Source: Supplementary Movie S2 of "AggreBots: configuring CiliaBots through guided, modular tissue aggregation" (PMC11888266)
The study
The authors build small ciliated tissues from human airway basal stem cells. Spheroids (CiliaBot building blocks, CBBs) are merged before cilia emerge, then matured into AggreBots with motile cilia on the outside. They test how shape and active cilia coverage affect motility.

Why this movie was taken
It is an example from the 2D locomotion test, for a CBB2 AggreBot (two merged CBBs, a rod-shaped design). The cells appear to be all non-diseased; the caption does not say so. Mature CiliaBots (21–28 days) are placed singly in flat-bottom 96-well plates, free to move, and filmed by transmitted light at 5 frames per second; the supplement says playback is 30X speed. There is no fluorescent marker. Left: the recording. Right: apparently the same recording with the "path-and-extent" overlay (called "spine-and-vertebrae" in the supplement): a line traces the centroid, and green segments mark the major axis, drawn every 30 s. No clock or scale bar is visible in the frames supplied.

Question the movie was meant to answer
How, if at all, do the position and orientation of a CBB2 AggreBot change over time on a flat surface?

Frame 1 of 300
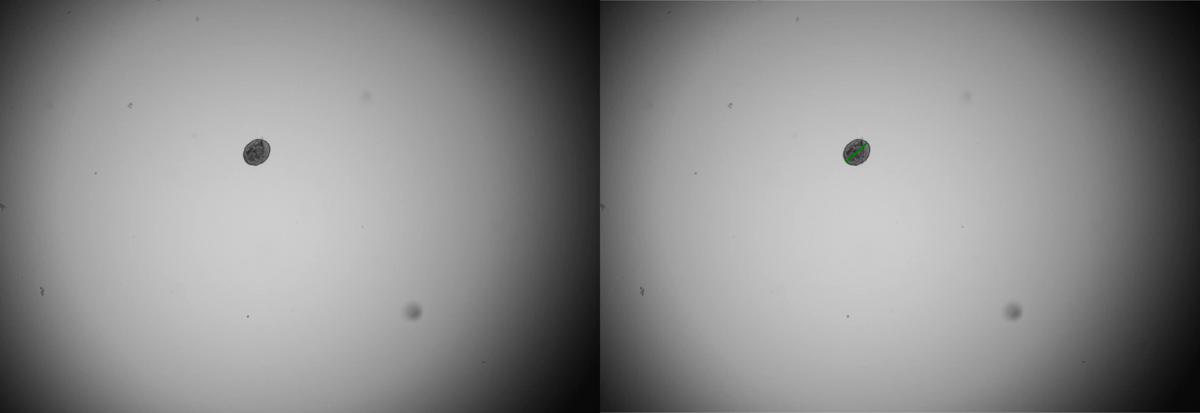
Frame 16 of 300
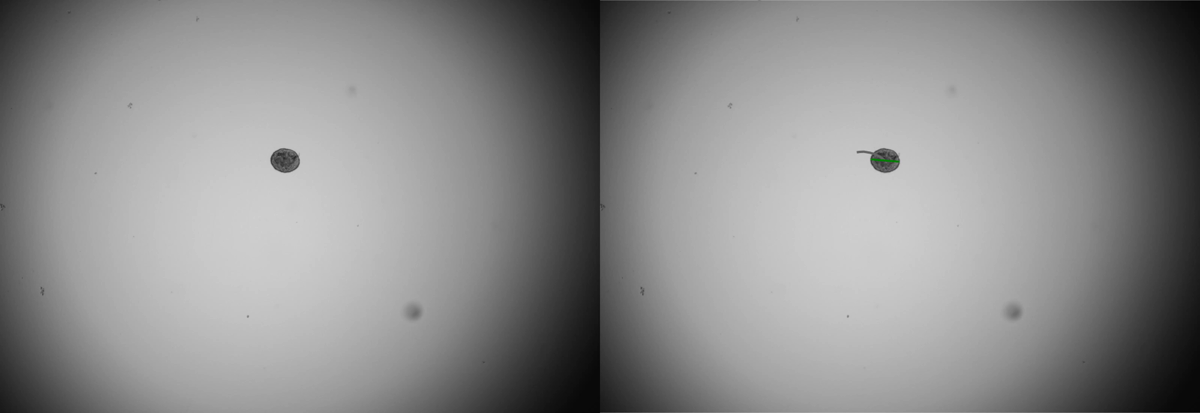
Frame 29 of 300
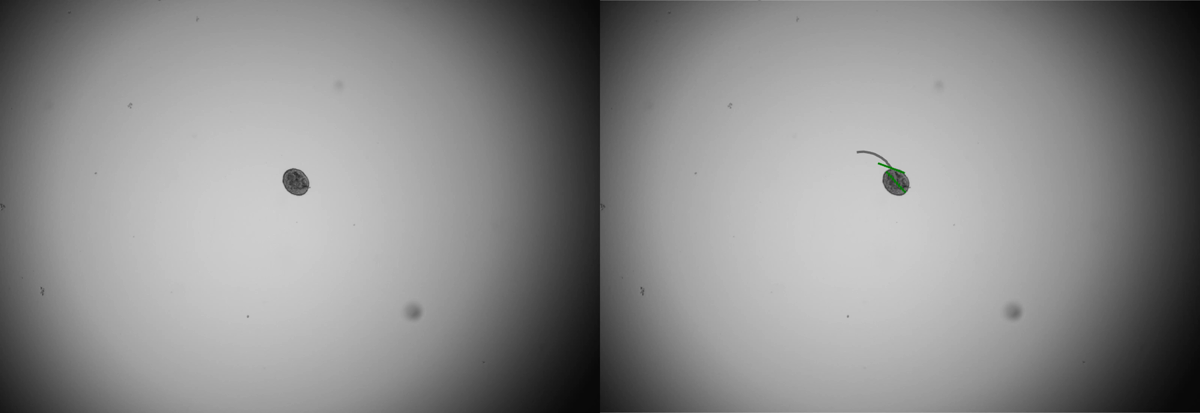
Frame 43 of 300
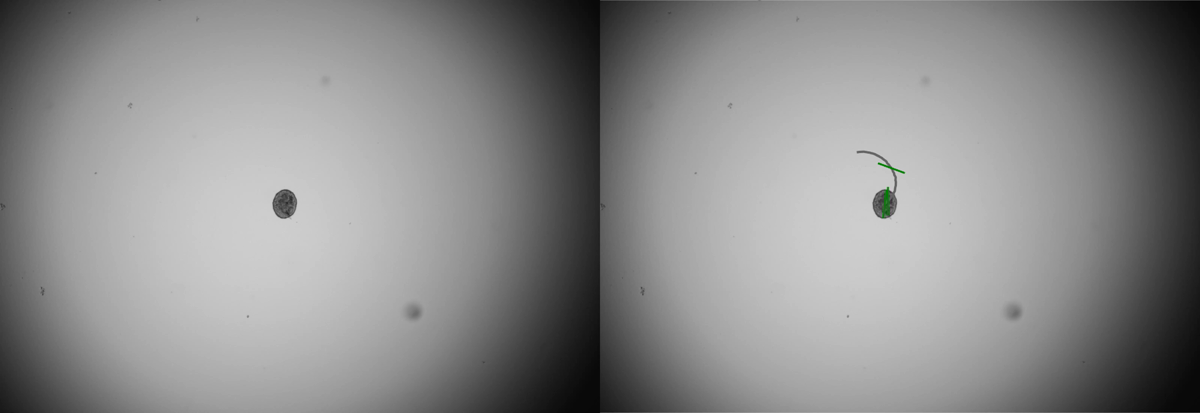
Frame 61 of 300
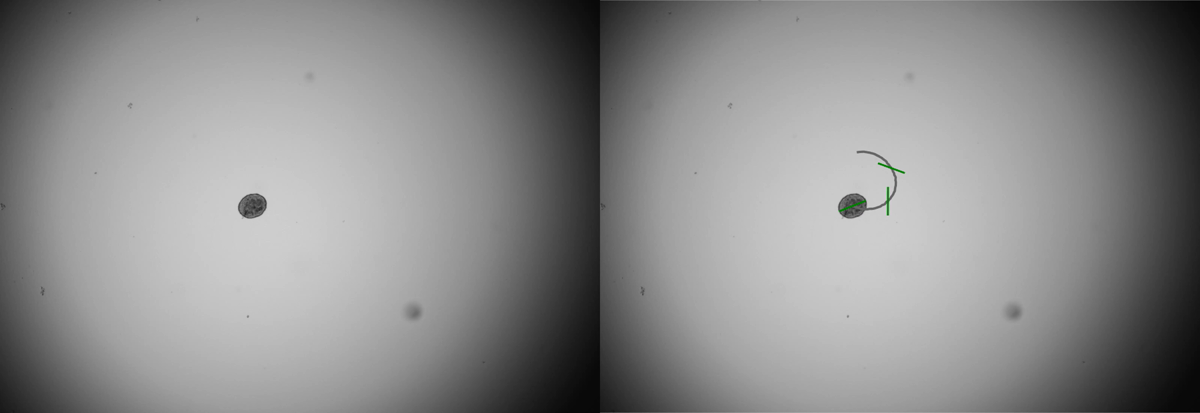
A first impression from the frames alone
The two-unit tissue travels persistently about 35-50 degrees off its own long axis. Seen: on every flank of all three loops the heading lies well off the long axis, toward the inside of the turn, while tag and axis turn together. Inference: the net ciliary push is fixed in the tissue but not aligned with the presumed fusion axis, so merging two units did not by itself set the direction of thrust. A rod-shaped design would lead one to expect travel along or across its axis. The axis seen could also be a tilted projection, not the original fusion axis.

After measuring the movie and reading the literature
Two-unit tissue swims obliquely to its long axis
A small swimming tissue made by merging two balls of human airway cells kept an angle of about 44 degrees between its travel direction and its long axis through almost three turns, while the one other all-healthy two-ball tissue measured kept about 18 degrees and leaned the other way relative to its turn.

What would settle the cause comes first, because it is missing: no movie opened here maps ciliary beating in a swimming body, labels the two building blocks, or gives many two-unit individuals. What follows rests on two all-non-diseased two-unit AggreBots.

The AggreBot in Movie S2 really does travel obliquely. In all 300 frames its heading lies about 44 degrees from its long axis, on the inner side of a clockwise path, through nearly three turns. Two thresholds agree, internal marks turn with the outline, and the authors' drawn axis matches mine (median difference 0.4 degrees). The body seems to turn in the plane without rolling.

The 36-49 degree range is partly a once-per-loop wobble. Allowing a small constant drift narrows the angle to 43.5 degrees with a spread of 2.5. That correction has limits: it helps only modestly on data not used for fitting, a floating out-of-focus speck moves in a different direction, and the angle still creeps by about 4 degrees. The mean offset does not depend on it.

The other two-unit AggreBot (S10) is at least as steady, but at 18 degrees and leaning to the outside of its turn. So a steady oblique heading holds in 2 of 2, while the first reader's 35-50 degrees and inward lean hold in 1 of 2. A single-unit body is weak evidence, since its raw angle wanders from 65 to about 90 degrees; three-unit and hybrid outlines are too round or threshold-dependent.

A net ciliary push and torque fixed in the tissue would explain this, and a nearly round body should move close to the direction in which it is pushed. That is inference. In a turning body the heading also depends on the point followed, although here no point on the long axis inside the body moves along that axis. Whether the long axis is the fusion axis is unknown for this individual; the paper's dye-labelled control suggests it often is.

The paper draws path and axis together but I found no offset angle reported; its cartoons show travel roughly across the axis, which neither individual does. It already reports no significant difference between two-unit AggreBots and equal-cell-count UniBots in speed or rotation. Anthrobot work found circling bots with higher cilia symmetry about axes other than the movement axis, and active-rod models include tilted propulsion. What is left is two measured angles: a sound but modest new case of a known kind.

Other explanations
1. Tracking or overlay artefact (<0.02): two thresholds, texture and the authors' axis all agree. 
2. Flow or slope produces the mean angle (<0.03): a lab-fixed push would average out over 2.9 turns; fitted drift is about 0.17 against a speed of 1.85 px/frame and leaves 43.5 deg. The origin of the once-per-loop wobble stays open, since the speck moves in another direction; it is out of focus, so probably at another height and not a clean flow test. 
3. Choice of reference point (about 0.1 as the main account): the point where sideways velocity vanishes is 22 px behind the centroid, outside the 15 px half-length, so no point on the axis inside the body moves along the axis; in S10 it is 16 px ahead, just beyond the front tip (half-length 14 px). 
4. Visible axis differs materially from the fusion axis, or is a fixed tilted projection (about 0.3): no label here and the body is nearly round. Against: inverse aspect ratio 0.83 fits Day-20 CBB2 values in Fig. 2C, and the dye-labelled control in Fig. 4C has its boundary roughly across the major axis. Steady outline and texture argue against changing tilt, not fixed tilt.

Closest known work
Nearest opened paper: PMC10811512, Anthrobots (opened): ciliated human airway spheroids; circular movers (n=15) have axes with higher bilateral cilia symmetry than the movement axis. Same: heading need not follow a body symmetry axis. Different: cilia symmetry, not outline long axis; no planned two-unit fusion. 
PMC11888266 and PMC12467051 (both opened): the source and its journal version; draw path and axis together, no offset angle found. 
PMC8630027 (opened): simulated active rods with propulsion tilted from the long axis, including 45 deg; it notes transverse and longitudinal rods made experimentally. 
PMC12787454 and PMC8479359 (not opened, abstract only): dimer and L-shaped swimmers. 
LEFT AS NEW: measured, steady heading-to-axis angles (44 and 18 deg) in two fused-airway tissues, nothing more.

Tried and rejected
First global-threshold segmentation locked onto dark corners in four of five other movies; discarded. A second script returned nothing. A local-background tracker worked. "Heading leans inside the turn" as a rule: rejected, S10 leans outside. CBB3 angles: not used, since the axis is ill-defined (S3 axis turn 805-814 vs heading 1482 deg) or threshold-dependent (S12). UniBot as a firm control: downgraded, because its steadiness depends on a drift fit. Drift as a proven uniform flow: not supported by the speck; a first attempt to track the speck used a wrong start position and failed.

